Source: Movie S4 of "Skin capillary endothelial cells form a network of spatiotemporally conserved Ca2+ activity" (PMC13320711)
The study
The authors use two-photon microscopy to film calcium in the capillary endothelial cells of palmoplantar skin in living, anaesthetised adult mice, and test what the gap junction protein Connexin 43 (Cx43) does in it.

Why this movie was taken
It compares two genotypes side by side. Left, control; right, Cx43cKO, in which Cx43 is deleted only in endothelial cells by tamoxifen-induced Cre. According to the text, mice were imaged about one week after the first tamoxifen dose. Green is GCaMP6s, a calcium sensor in endothelial cells (brighter when calcium rises); magenta is H2B-mCherry, marking endothelial nuclei. Each recording is 300 frames, 3.44 s apart (17 min 12 s), with a clock at lower right starting at 00:00. Scale bar 20 µm. After the timelapse, the movie shows a still maximum intensity projection of GCaMP6s for each panel, in a fire colour scale (dark blue low, white high); this is a summary over the recording, not a later time point.

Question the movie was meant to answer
Does endothelial calcium activity across the capillaries, in space and over time, differ between control and Cx43cKO mice, and if so how?

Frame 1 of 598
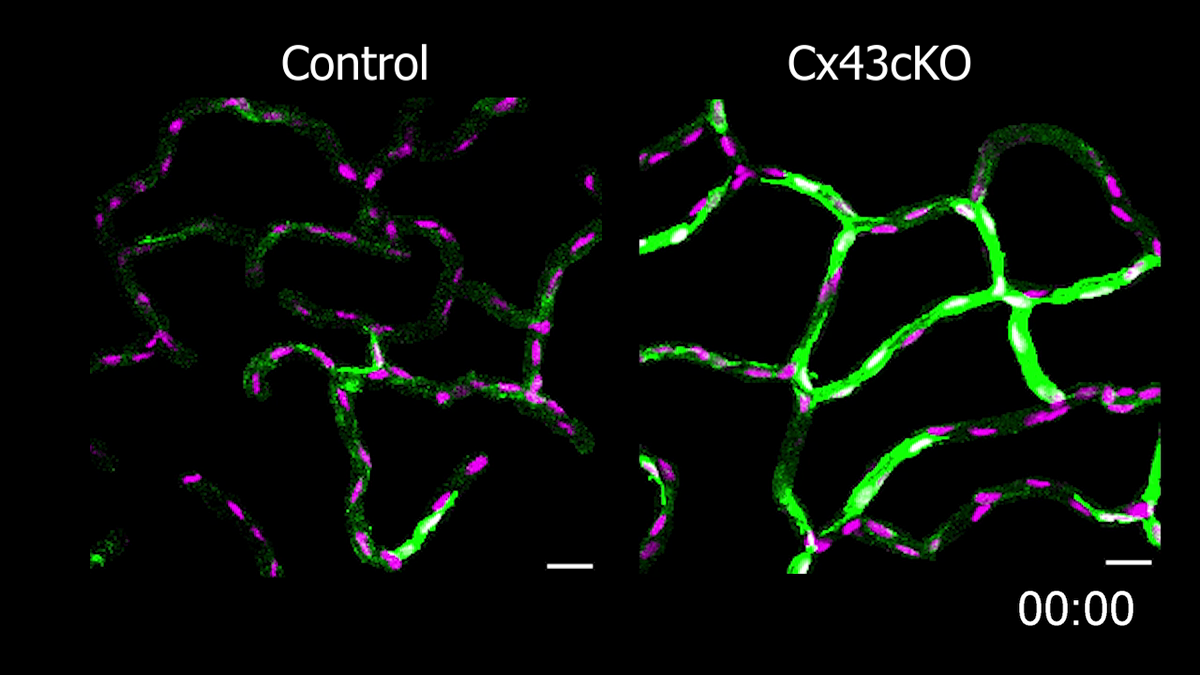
Skin capillaries are tubes of elongated endothelial cells, each with one H2B-mCherry-marked nucleus, that join end to end and, in places, side by side (in brain, one or two cells wrap a capillary in about equal proportions [PMC10503221]). In endothelium generally, flow and chemical signals raise cytosolic calcium through IP3-triggered release from the ER and entry across the plasma membrane; pumps then clear it. These rises help tune nitric oxide production, junctions and blood flow. Gap junctions built from Cx43 can pass small messengers such as IP3 and calcium between neighbours, so deleting it tests whether this coupling shapes which cells signal, when, and for how long.

At the start, most control cells rest at low calcium, with GCaMP6s faint along the walls. A few are active, notably in the short connecting segment at a central branch point and in one arm of the lower V-shaped vessel, while their neighbours stay dim. In the Cx43cKO network, high calcium fills long runs of adjacent cells and reaches several junctions, yet some stretches, such as the upper arching loop, remain quiet. So many cells can be elevated together without Cx43, perhaps because each fails to return to rest, or because other connexins (Cx37 and Cx40 in other endothelia [PMC4036488]) still couple them. One frame cannot separate sustained elevation from coincident transients, and sensor expression could contribute to the brightness difference.

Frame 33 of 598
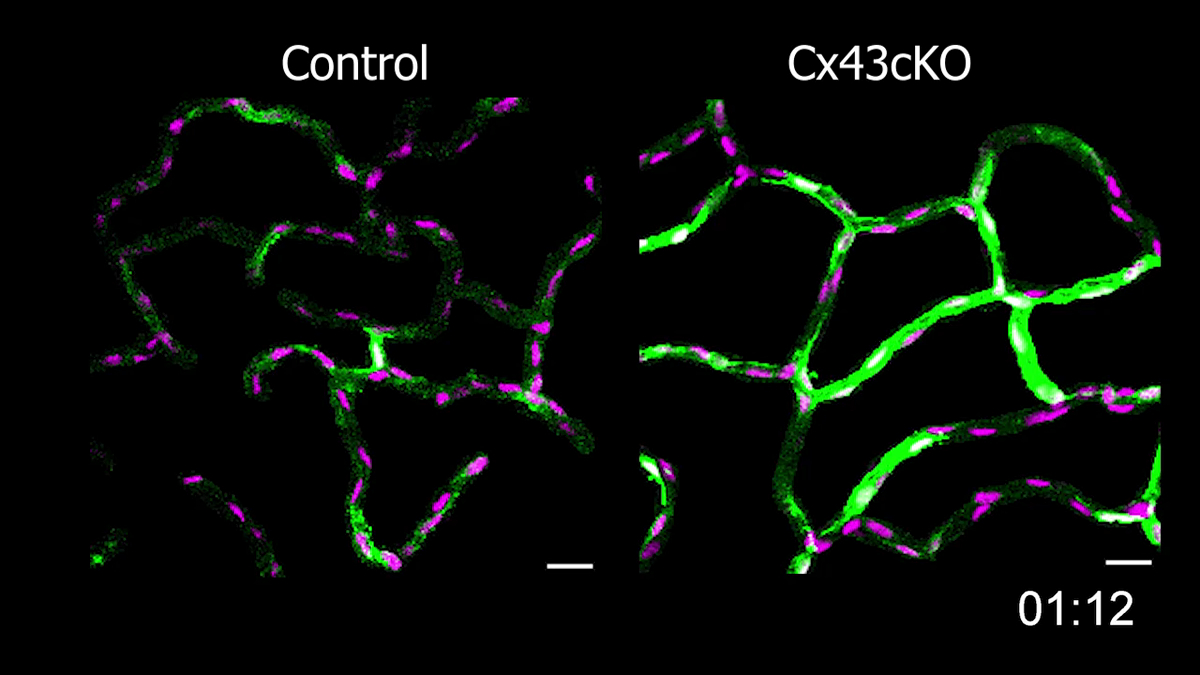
Control endothelial cells signal in brief, separate turns. In the V-shaped vessel, calcium is high in one arm at the start and fades over about 40 s as a cell in the other arm rises, peaks around 30-51 s and falls by about 1 min. The short connecting segment dims by 24 s, then fires strongly again from 01:08, so a cell can recover and repeat. Release followed by pump-driven clearance probably produces these pulses. Adjacent cells firing in sequence could reflect a messenger passing between them, but the lag is long enough that independent firing fits too.

In the Cx43cKO network, largely the same cells stay elevated throughout, which favours sustained elevation over the coincident transients left open earlier. Continued calcium entry or weak clearance could hold them there, though display saturation may hide oscillations. Not every cell does this. In the vessel entering the central-left junction from the side, calcium rises at about 00:17, dips near 00:34, rises again by 00:44 and is back down by 01:05, pulses much like those in control. Cells at the upper-left branch fall, while calcium rises at the base of the quiet arch. Losing Cx43 has therefore not locked every cell in one state.

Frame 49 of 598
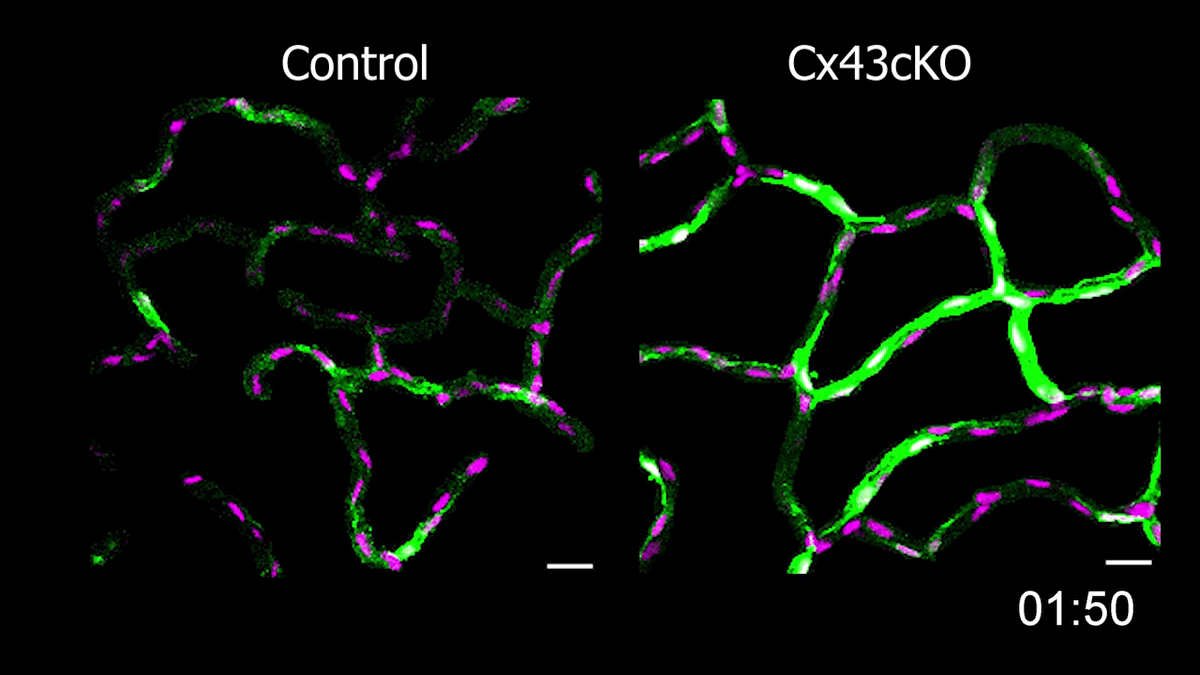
Control endothelial cells keep firing one or a few at a time, and their pulses differ in length. The connecting segment holds high calcium from 01:12 to about 01:36, then drops to near rest by 01:50. In the upper-left vessel, by contrast, a cell goes from quiet to bright within one 3.4 s interval and is already fading at 01:43. Rapid release with slower clearance would fit this shape. Near the lower-left branch, one cell is raised at 01:29; a cell across the junction then lights at its branch-facing end from about 01:39 and fills by 01:50. A messenger crossing the junction could explain this, but so could coincidence. One cell in the top vessel stays moderately raised, so sustained calcium is not exclusive to the knockout.

In Cx43cKO, most central cells remain high, but one that was high from the start does clear: at the upper end of the vessel linking the upper-left and central-left junctions, calcium falls to less than half between about 01:05 and 01:40, while its neighbour toward the upper-left branch rises further. The base of the arch also falls back, so its rise was temporary. Some cells without Cx43 can thus still clear calcium, even from a high starting level, which argues against a uniform clearance failure.

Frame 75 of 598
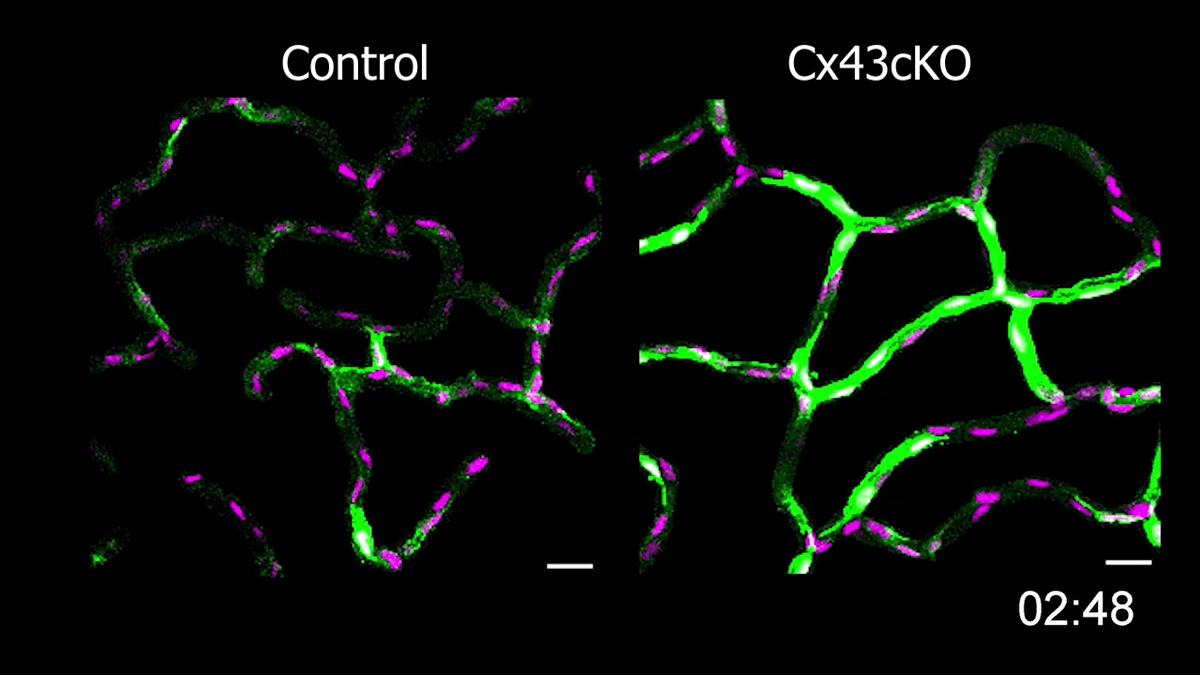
Control endothelial cells keep cycling between rest and brief calcium pulses, and the same cell can fire repeatedly at uneven intervals. The connecting segment is moderately raised at 02:10, back down by 02:17 and high again by 02:45, so its stores probably refill within tens of seconds. Distant cells also overlap: at 01:56 cells beside that segment and in both arms of the V-shaped vessel are raised together. Around the right-hand junction, several adjoining stretches rise by 02:38 and partly fade by 02:48, which could reflect a shared messenger or a common local stimulus.

In the Cx43cKO network, the central cells stay high, now for nearly 3 min. The cell at the upper end of the linking vessel, which had cleared, comes back abruptly between 02:10 and 02:14, and the upper cross-segment on the other side of that junction rises about 7-10 s later, while the far end of the lower diagonal vessel dims. Persistent and changing cells therefore coexist. This short delay across one junction hints at residual coupling through other connexins, but it is a single event and independent firing remains possible.

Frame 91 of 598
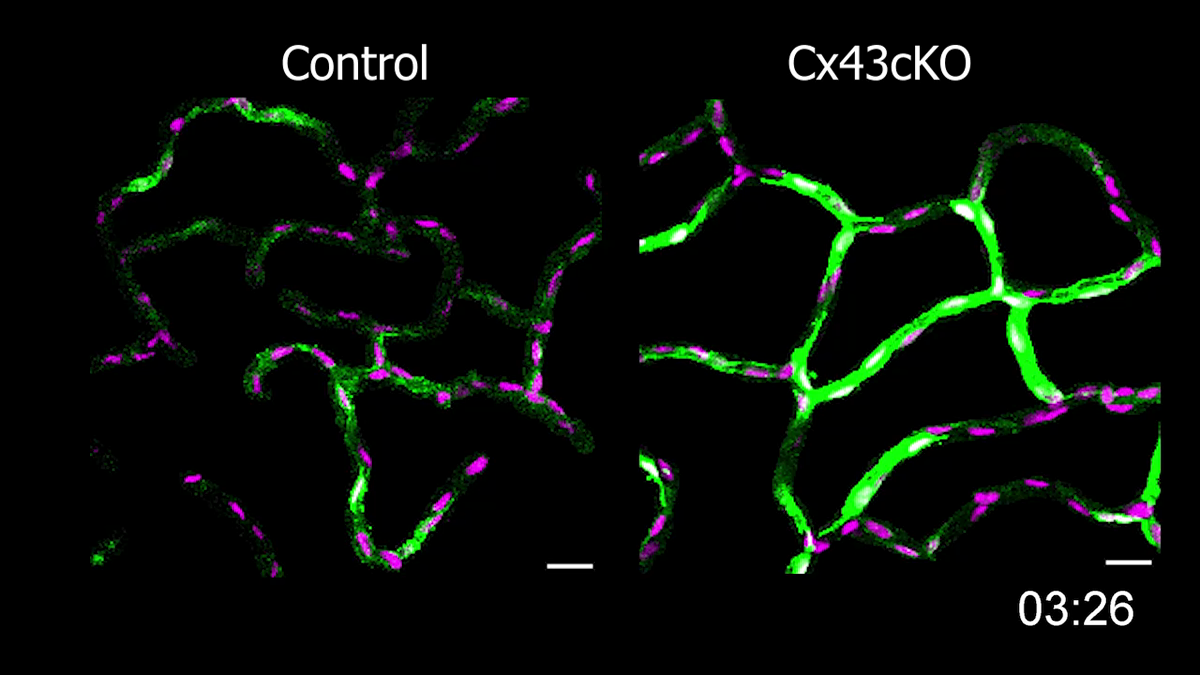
Control endothelial cells again pass in and out of calcium pulses at different places. In the V-shaped vessel, the cell low in one arm is high until 02:55 and falls by 02:58, just as a cell in the other arm rises; that second pulse is largely over by 03:05. This repeats the alternation seen in the first minute, which makes coupling across the bend more plausible. Yet the next pulse, from 03:12, is higher in the first arm, so no single wave is travelling one way. The connecting segment declines gradually after 03:05, while the short vessel at the right-hand junction fires at 03:12-03:19 and is down by 03:26, when stretches of the top vessel rise.

In the Cx43cKO network, the same central cells remain high, now beyond 3 min. The upper cross-segment dims by 03:26, though the cell at its junction with the arch brightens. Its earlier recruitment was thus temporary: sustained calcium in neighbours did not hold it up, which suggests persistence is set largely cell by cell.

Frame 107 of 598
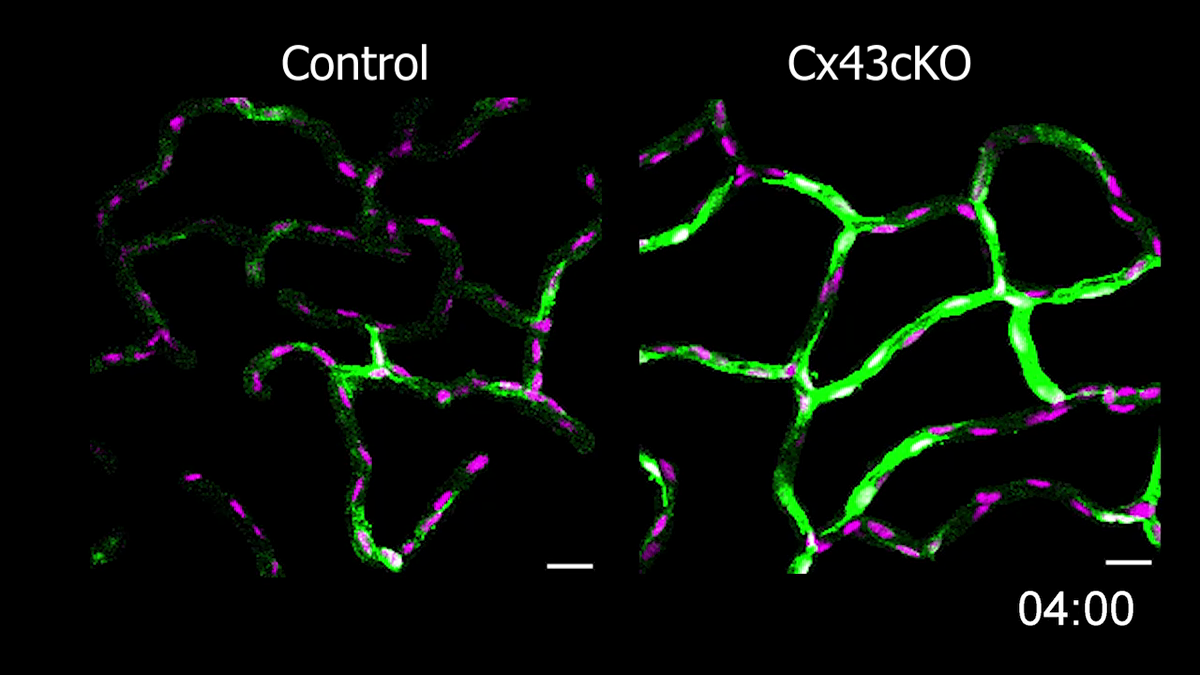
Control endothelial cells complete another round of short pulses, with a local cluster forming around the connecting segment. Both active arms of the V-shaped vessel return near rest by 03:36. The cell at its bend then fires at 03:43, fades by 03:50 and fires again at 04:00, so stores can support a second release within about 17 s. The connecting segment rises from 03:43, and calcium climbs in the adjoining stretch toward the V-shaped vessel from 03:50 to 04:00. This ordered, contiguous rise fits messenger passage between neighbours, though a shared local stimulus would too. The stretch above the right-hand junction fires separately, by 04:00.

In the Cx43cKO network, the central cells remain high through 4 min, while the cell where the cross-segment meets the arch falls again. The long-quiet arch now activates modestly. Its base, beside persistently active cells, and its crest rise together at about 03:47, with a dim stretch left between them, and the outer limb starts to follow by 04:00. No continuous spread links the base to the crest, so a shared local trigger or separate firing fits as well as influence from the active neighbours. Either way, quiet cells without Cx43 can still raise calcium.

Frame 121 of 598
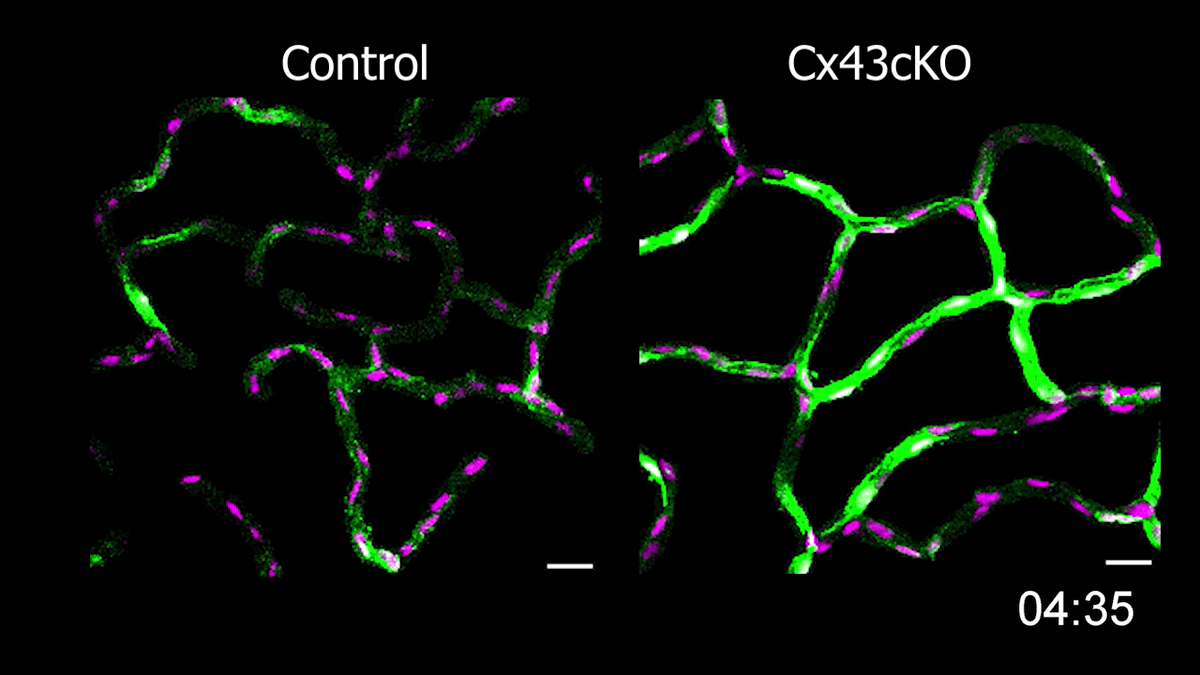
Control endothelial cells close one local episode while others build or persist. Around the connecting segment, the adjoining stretch is much lower by 04:14, but the segment itself holds high calcium until about 04:21 and drops by 04:28. Neighbours that rose together thus cleared separately, so any shared trigger does not set how long each pulse lasts. At the bend of the V-shaped vessel, the cell that refired at 04:00 is still high at 04:35, joined by the first arm from 04:11 to about 04:21, so control signals are not always brief. In the upper-left vessel, a cell fires at 04:11, a side-branch cell follows by 04:28, and a cell beyond the junction is high at 04:35. This order, over roughly 20 s, suggests a slow relay of messenger or regenerative release, although stretches between the active cells stay dim and independent firing remains possible.

In the Cx43cKO network, the central cells are still high past 4.5 min. The arch's modest activation has largely subsided, and the upper cross-segment rises again by 04:35. Cells without Cx43 can therefore still produce repeated, reversible rises beside persistently elevated neighbours.

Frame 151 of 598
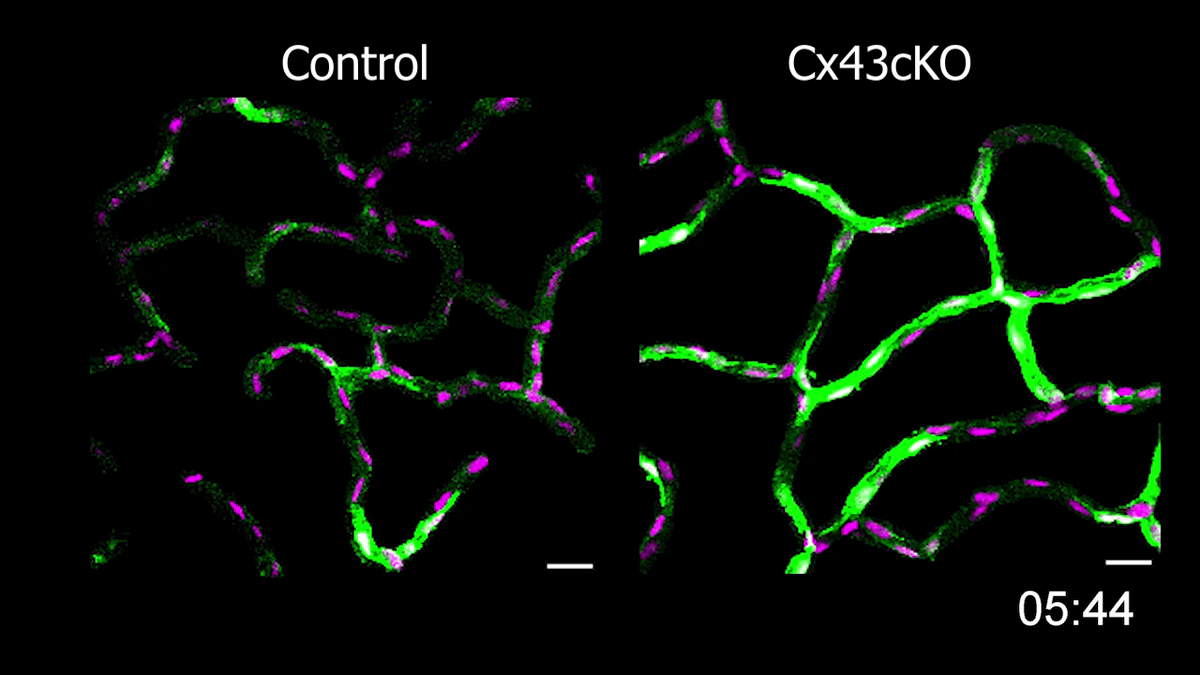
Control endothelial cells end one round of pulses, pass through a quieter spell, and start another at familiar sites. In the upper-left vessel, the last cell to fire drops sharply by 04:45, and the wall strip follows by 04:55. Both rise weakly together at 05:19 and are down by 05:30. Their repeated pairing modestly supports coupling or a shared trigger, though no order is resolved this time. The bend of the V-shaped vessel holds high calcium, with brief dips, until about 05:00, a full minute, before falling by 05:06: even with Cx43, one cell can stay raised this long and then clear. Calcium then rises in one arm beside it by 05:33 and is high on both sides at 05:44. The branch region near the connecting segment is also active by then, but the stretch between stays fairly dim, so this looks like two local episodes rather than one wave.

In the Cx43cKO network, most central cells remain high past 5.5 min. However, the segment below the arch weakens, the cell at the upper end of the linking vessel falls to about half again by 05:30, and the vessel entering the central-left junction from the side rises, so even long-lasting elevation can relax in some cells.

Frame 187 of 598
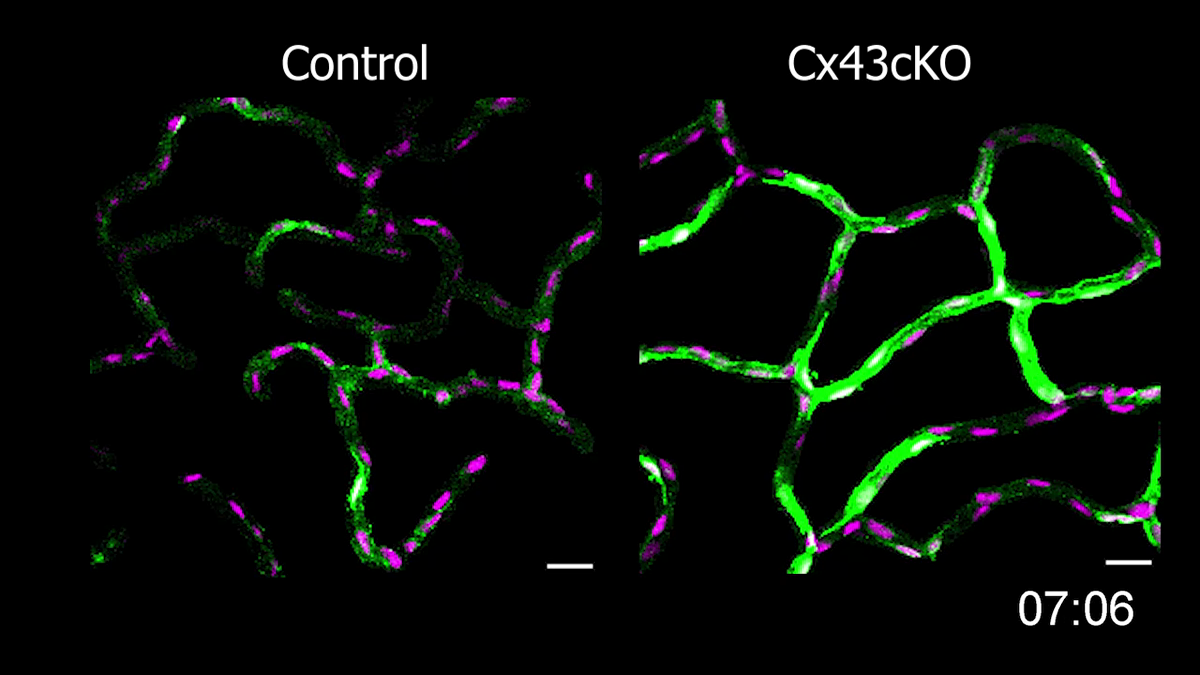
Control endothelial cells let one set of pulses clear and start others in separate parts of the network. Calcium at the bend of the V-shaped vessel falls sharply by 05:57. Near the connecting segment, the cell in the adjoining right-hand branch is high at 06:11-06:25, the segment itself peaks around 06:35, and it is down by 06:52. Messenger passage could produce this staggered order between touching cells, but a shared stimulus or independent firing also fits. The cell above the lower-left branch peaks around 06:04-06:11, is low at 06:39, fires again at 06:52 and is low by 07:06, so it probably reloads its stores quickly. Fresh pulses at 07:06 occupy mid-arm of the V-shaped vessel and the upper central loop, with dim stretches between them.

In the Cx43cKO network, the central cells remain high past 7 min. The segment beneath the arch is weaker until about 06:25, then recovers by 06:32. Around the same time the outer limb of the arch lights for about 30 s, most strongly at 06:32-06:39, and the cell where the cross-segment meets the arch jumps to high at 06:39. Calcium then extends along the vessel toward the upper-left junction by 07:06. Prolonged elevation thus persists beside local, reversible pulses.

